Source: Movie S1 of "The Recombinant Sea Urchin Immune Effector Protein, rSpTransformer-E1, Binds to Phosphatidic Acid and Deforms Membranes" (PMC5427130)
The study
The authors ask whether and how rSpTransformer-E1 (rSpTrf-E1), a recombinant immune protein from the purple sea urchin Strongylocentrotus purpuratus, interacts with membrane lipids, using lipid strips and synthetic liposomes.

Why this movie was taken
It shows giant unilamellar vesicles (GUVs, larger than 1 µm) after the protein was added. There are no cells. By the methods, the GUVs are about 10% phosphatidic acid and 90% phosphatidylcholine. The membrane dye DiD labels the bilayer (shown red). The text suggests this is the first experiment, with FITC-labelled protein and no dye inside the vesicles, but the caption does not confirm this. The protein was added at the upper right edge of the well and probably spread towards the lower left. Single-panel confocal images, 15 s apart, starting about 12 min after addition; 18 frames. No scale bar or clock is seen in the frames checked. White arrows were added by the authors.

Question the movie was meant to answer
What, if anything, happens to the vesicles over time in the presence of the protein?

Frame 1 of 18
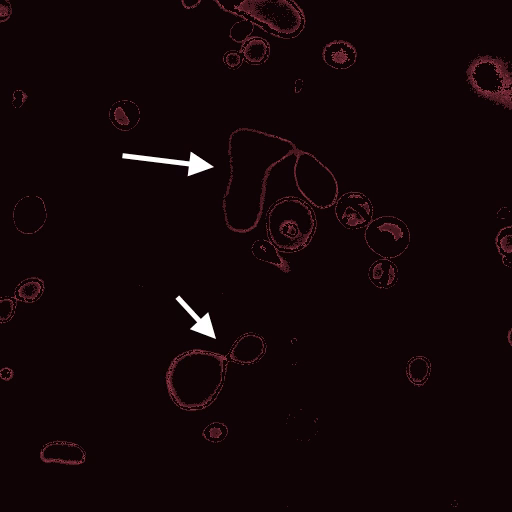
The system is a membrane stripped to its lipids: giant vesicles of about 90% phosphatidylcholine and 10% phosphatidic acid, with DiD marking the bilayer. With no cytoskeleton, each vesicle's shape depends on its area, enclosed volume, tension and curvature. Phosphatidylcholine forms a stable bilayer with no net charge, while phosphatidic acid adds negative charge and, with its small headgroup, a tendency to bend or destabilise the sheet. In other work rSpTrf-E1 is intrinsically disordered in solution and binds several microbial surface molecules [PMC5491942]; here the question is whether it also acts directly on lipid.

About 12 minutes after addition, most vesicles are intact and many are round, as expected when membrane is taut around its contents. The upper arrowed vesicle is instead long and bent, so it has spare area for its volume and low tension. It tapers to a point where it meets an oval neighbour, and the lower arrowed pair also meets at a drawn-out tip. These could be adhesions, lipid tethers or open necks from incomplete budding or fusion. The round neighbour clearly holds a smaller vesicle, common in GUV preparations. The evenly paired lines around many others, equally spaced on large and small lobes, are more likely the two edges of one bright wall than nested vesicles. The protein itself is not visible, and without an untreated frame these shapes cannot yet be credited to it.

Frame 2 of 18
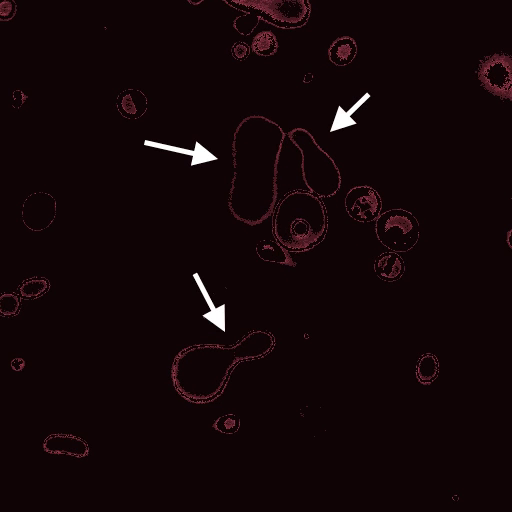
The low-tension vesicles remodel within 15 s, while most round ones keep their shape and only drift with the field. In the lower arrowed pair, the pinched junction gives way to a wide neck, so the two lobes now share one membrane and one lumen. This argues against simple adhesion. Either a narrow neck that already joined the lobes has widened, which needs no bilayer merger, or two vesicles have just fused. An open neck lying slightly out of the optical plane before could look similar.

The upper long vesicle retracts its tapered corner into a rounder-ended shape, while its oval neighbour becomes club-shaped, its narrow end still at the contact. Lipid and contents may be passing between them, but each could be reshaping alone. Protein bound to phosphatidic acid in the outer leaflet could change curvature and drive this; spare membrane also fluctuates without protein, so the cause remains open.

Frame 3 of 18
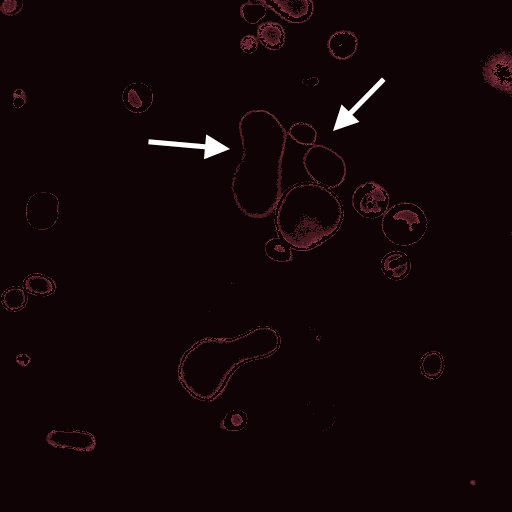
The club-shaped vesicle is now budding: its narrow end has rounded into a small compartment, joined to the larger lobe only at a point. In 15 s one smooth outline has become two, each walled by DiD-labelled membrane. Two lobes need more membrane per enclosed volume than one, so this vesicle had area to spare. A slight excess of outer-leaflet area, as would come from protein inserting there, favours such a bud, but losing water osmotically could do the same. A thin neck may still connect the lobes, so complete fission is not shown.

The small lobe keeps its contact with the long vesicle, which is developing a waist on its far side. The lower arrowed vesicle goes the other way, its neck broadening further. Necks closing and opening in the same field make neck widening a good alternative to fusion for the earlier change there. The nested vesicle in the large neighbour has disappeared from view as that neighbour's outline widened, most simply a shift in optical plane.

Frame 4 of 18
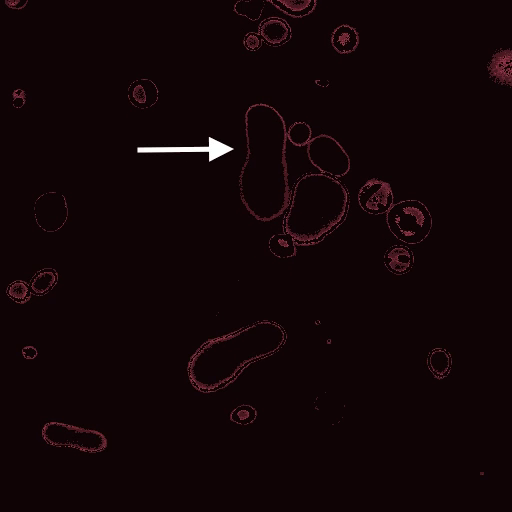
The bud is settling into the shape that bending energy favours. The small lobe has rounded from an oval to a near-circular, slightly smaller outline, while still touching both the larger lobe and the long vesicle. A sphere encloses its contents with the least membrane, so this fits a lobe closed off by a very narrow neck or fully separated. DiD outlines alone cannot tell these apart, or show whether the lobe has opened into the long vesicle.

The lower arrowed vesicle continues the opposite way: its waist has become much shallower, leaving one elongated, shared compartment, as expected once a wide neck lets membrane and contents redistribute. The long vesicle has lengthened slightly and keeps its shallow waist, about three quarters as wide as its larger lobe, so it remains slack and the constriction has neither opened nor closed decisively.

The large neighbour, nearly round before, now has a flattened side against the long vesicle. It probably has slack membrane too, through water loss or added area, although crowding or a different optical section could contribute. None of the vesicles in this cluster has visibly burst.

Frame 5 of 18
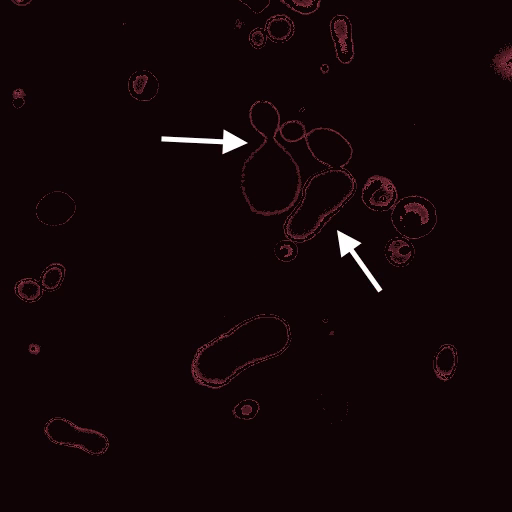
The long vesicle is now budding: within 15 s its shallow waist has narrowed to about a quarter of its former width, making a neck between a small upper lobe and a large rounded one. The neck walls remain apart, so the lobes still share membrane and lumen. Such a fast switch from tube to pear shape is known in slack vesicles when outer-leaflet area slightly exceeds inner-leaflet area. Protein inserting beside phosphatidic acid could supply that excess, but water loss or spontaneous fluctuation remains possible.

The large neighbour, newly arrowed, has gone from a broad, flattened outline to a long one narrowing toward one end, supporting the view that it too has slack membrane; its smaller section may reflect volume loss or a shifted optical plane. The inner line follows the outer at the same narrow spacing all round, as expected if both are the edges of a single bright wall; a separate nested vesicle would not be held so evenly. The small lobe beside them has become oval again, so it had not settled into a taut sphere. Many rounder vesicles stay intact, so the response is uneven.

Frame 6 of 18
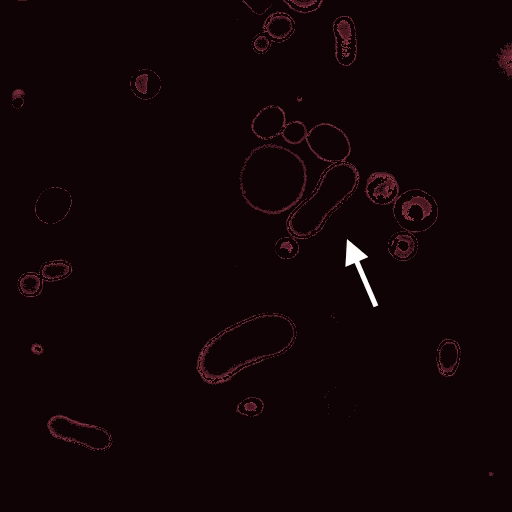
The long vesicle has apparently divided: within 15 s its open neck has closed and two complete DiD-labelled outlines lie apart, a small oval one and a large, nearly round one. Two near-spheres need more membrane for the same total volume than one pear, so division uses up slack, and the large product's rounder outline fits membrane drawn taut. Neither product has visibly collapsed, so the break probably resealed quickly. A tether too thin to resolve, or a neck out of plane, could still link them.

Outer-leaflet crowding or insertion by protein could supply the curvature that squeezes such a neck; in other work, protein binding to one side of a GUV can drive division this way [PMC7021675]. Phosphatidic acid's small headgroup may ease the final bilayer break. Both are guesses here.

The arrowed neighbour grows longer and more slender and its shallow waist now shows on both sides, but the waist itself is no narrower and the lumen is continuous. The elongated vesicle formed from the lower arrowed pair has barely changed, so the remodelling remains uneven.

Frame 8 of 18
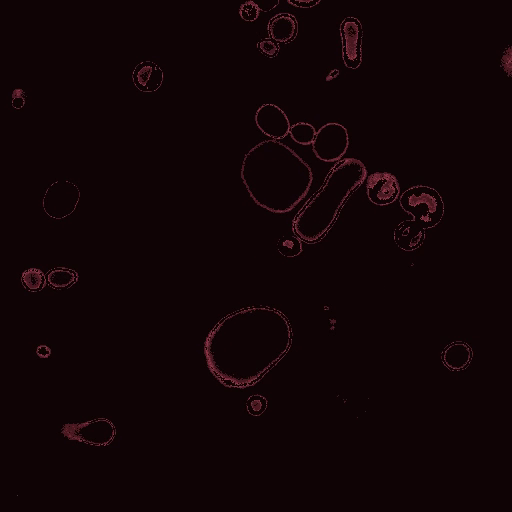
The vesicles are still exchanging shapes, and the division in the cluster looks less final than I suggested. Its large product, which I read as drawn taut, has lost its roundness: it is flattened beside the arrowed neighbour and touches the small oval product again. So it keeps slack membrane, and a thin tether may still join the two, though drift could also restore contact. The arrowed neighbour keeps its waist and single lumen without narrowing further, so division there has stalled for now.

To the right of the cluster, a round vesicle is drawn in toward the smaller one it touches, making a curved shoulder at an open-looking junction. Adhesion pulling slack membrane over its neighbour would do this. The opening itself is weak evidence for fusion, because outlines also flare into each other where the oval vesicle touched the arrowed one, and two bright walls lying together can look like that.

The merged vesicle from the lower arrowed pair has broadened in two steps to a full oval, completing its passage from two lobes to one compartment. Relaxation, water entry or rotation could explain this. The slender vesicle farther out now looks pear-shaped, with a blurred end that is probably membrane cut at a grazing angle, so rupture is not shown.

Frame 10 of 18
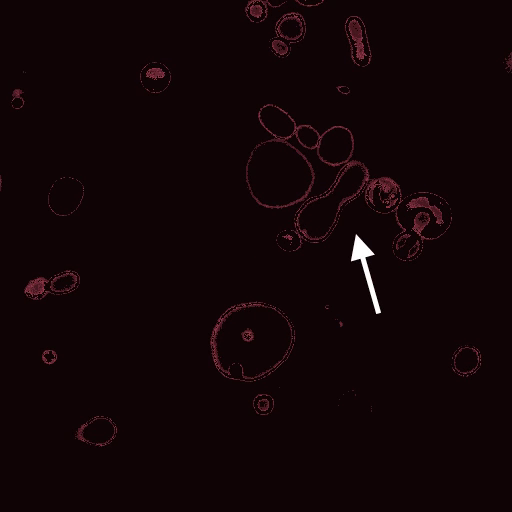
The arrowed vesicle has resumed constricting: its waist, nearly static when I called division stalled, deepens mainly over the last 15 s, from about 18 to 12 pixels, into an open hourglass neck. The lumen remains continuous, so this is shape change, not fission.

The merged vesicle below the cluster becomes nearly round and its inner outline kinks on one side; 15 s later a small dome of faint membrane projects into the lumen there. Two lobes that merge and round up are left with more membrane than one sphere of their volume needs, and folding the surplus inward would hide it. The outer edge runs unbroken beneath the dome, so its mouth is already narrow or closed, or an internal vesicle is simply stuck to the wall. A second, brighter internal vesicle has come into view away from the wall. Inward curvature is the reverse of what simple protein insertion in the outer leaflet predicts. Clustering of phosphatidic acid, whose small headgroup favours negative curvature [PMC9687397], is one possible explanation.

In the touching pair to the right, a stalked internal compartment now reaches the narrow junction, but the two outer lobes remain distinct. Completed fusion is not shown.

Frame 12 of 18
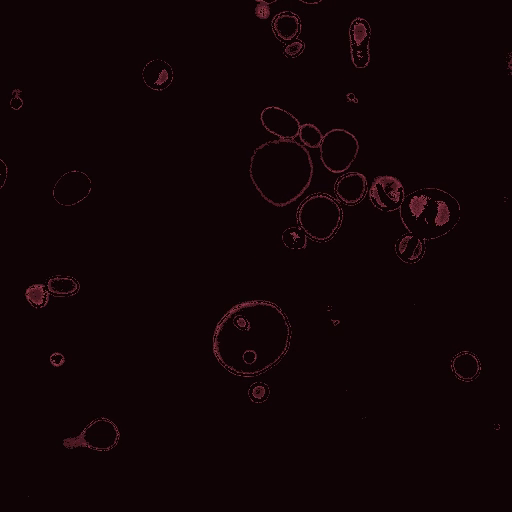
The arrowed vesicle has apparently divided. Over the first 15 s its hourglass neck squeezed almost shut, with DiD-labelled membrane converging there, and by the next frame two nearly round daughters sit side by side. Each has a complete wall with the same paired edges as the parent, so the membrane has pinched through and resealed without visible collapse. Rounding fits slack being used up, though an unresolved tether could remain. Curvature imposed by bound protein could supply the constricting force, but the movie does not show the protein.

In the merged vesicle below, the dome becomes a closed ring near the wall, then lies free in the lumen, strengthening the case for inward budding, although drift through focus remains possible. The brighter internal vesicle moves separately toward the opposite wall. The large vesicle's own section shrinks, its mean diameter down about 10% in 30 s; membrane taken inward, lost volume or a shift off its equator could contribute.

The pear-shaped vesicle's blurred end lengthens into a tail as its body rounds: it is either extruding membrane or constricting off a lobe that lies out of focus. In the touching pair, the stalked compartment is gone from view but the outer lobes remain distinct.

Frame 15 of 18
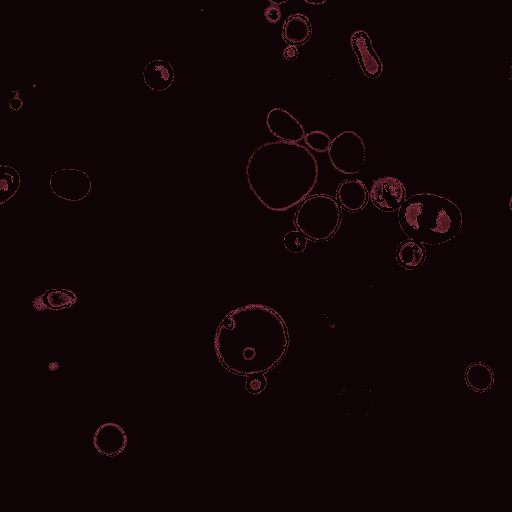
The divided daughters stay separate for another 45 s and hold nearly constant size. This strengthens the case for fission, though they still touch and a fine tether could persist.

The pear-shaped vesicle probably loses its tail: within 15 s its body becomes round, with only a small membrane fragment nearby, which then leaves view. Losing excess area this way would tighten the remaining membrane, although partial retraction, or a divided lobe drifting out of focus, is possible.

In the large merged vesicle below, the ring that arose as a dome stays free in the lumen throughout, so the case for completed inward budding holds. The other, brighter internal vesicle reaches the opposite wall and sits there like a dome, which shows that an internal vesicle touching the wall can mimic a bud. The large vesicle meanwhile keeps shrinking in section while the daughters do not, so a focus change common to the field is unlikely to explain it; volume loss or its own shift in depth could.

A small vesicle drifts into contact with it, and their outer outlines flare together. The daughters' outlines flare together in the same way, so this is most simply adhesion of two bright walls rather than fusion; mixing of contents is not shown.

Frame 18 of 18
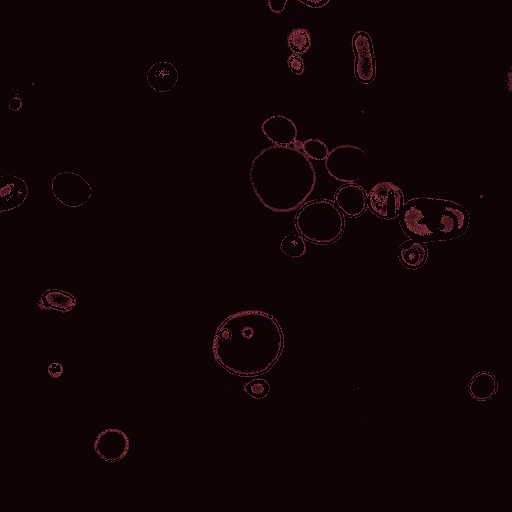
The contact below the large vesicle comes apart: the flared junction persists for 30 s, then by the last frame a clear gap separates it from the small vesicle, which is left lemon-shaped. Adhesion fits this, with a brief pull on the small vesicle's membrane as it lets go, though a transient lipid connection remains possible. The ring budded earlier is still free inside the large vesicle, whose mean diameter is now about a fifth below its widest, while the nearby daughters have not shrunk. Slow volume loss is one explanation; a section moving off that vesicle's equator is another.

In the cluster, the upper oval vesicle draws into a teardrop, then abruptly rounds within 15 s. A small DiD-labelled body appears at the vacated contact and persists, so the tip has probably pinched off, removing excess membrane. The divided daughters stay whole and separate, further supporting fission. The large oval vesicle nearby lengthens and flattens, so slack is not exhausted everywhere.

One neighbour's outline has a widening gap, yet it keeps its shape; a real hole that size should reseal or collapse, so weak labelling or focus is likelier. Budding and probable fission dominate without widespread lysis. Protein-driven curvature at phosphatidic acid remains plausible, but these frames cannot establish it.

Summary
Each vesicle is a lipid bilayer, mostly phosphatidylcholine with some negatively charged, curvature-prone phosphatidic acid. Its shape depends on membrane area, enclosed volume and any imbalance between the leaflets. Slack vesicles can bend, bud and divide, while taut ones stay round.

At about 12 min after protein addition, some vesicles were already slack and deformed. By 12 min 15 s the lower arrowed pair shared one lumen through a widened neck, through either fusion or reopening of an existing neck. A club-shaped vesicle had budded by 12 min 30 s. The long vesicle became pear-shaped at 13 min and apparently divided by 13 min 15 s. Its arrowed neighbour narrowed mainly from 14 min and apparently split by 14 min 45 s; the daughters stayed distinct to the end, at 16 min 15 s. The merged lower vesicle rounded up by 14 min; a dome of membrane then appeared on its wall and lay free inside as a closed ring by 14 min 45 s, probably by inward budding. Its section then kept shrinking. Other vesicles probably lost a tail (by 15 min) and a tip (by 16 min). Two later contacts looked like fusion but fit adhesion. Many round vesicles changed little, and widespread lysis was not seen.

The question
After protein addition, some vesicles remodel repeatedly: they elongate, constrict, bud, probably divide, and one probably buds inward. The best evidence is frames 4 to 6 for the long vesicle, frames 9 to 12 for its arrowed neighbour, with persistence to frame 18, and frames 9 to 12 for inward budding. Frames 1 to 2 show two lobes becoming one compartment, which may be fusion.

The movie answers the question partly. The shape changes are clear, but complete fission and fusion are not proven by membrane outlines in one optical plane. Nor can the protein be credited as cause: its signal is not shown, recording starts late, and untreated vesicles are absent. Leakage was not measured. A review by members of the same group describes budding or fission, fusion, invagination, leakage and clustering of phosphatidic acid in liposomes given rSpTrf-E1, no effect of the pre-dimerised protein, and evenly spread phosphatidic acid without protein [PMC5491942]. That supports the protein as cause, but the support lies outside this movie.

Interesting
First, one vesicle passes through several steps: two lobes merge (frames 1 to 2), the product rounds (to frame 9), and a small vesicle buds inward (frames 9 to 12). Merging may leave surplus membrane that is then folded in. I am fairly sure of the sequence, less so that the internal ring came from the wall rather than drifting into focus. Three-dimensional imaging with an outside dye, which a true inward bud would trap, would test it.

Second, after frame 9 this same vesicle loses about a fifth of its diameter in section, while the divided daughters nearby do not shrink. It may be losing volume, as leakage would allow, or its section may be moving off the equator. My confidence in a true volume loss is low. A luminal dye, volume imaging and matched osmolarity controls with buffer or pre-dimerised protein would separate these.

Third, the vesicle with a tail rounds up as the tail disappears (frames 12 to 13) and then stays round. Shedding may remove excess area and raise tension, or a lobe lying out of focus may have divided off; retraction is also possible. My confidence is moderate. A membrane-tension probe and volume imaging, with and without phosphatidic acid, would help.

One caution applies throughout: paired wall lines and solid internal patches probably come from how bright membrane is displayed, so they should not be counted as extra membranes.

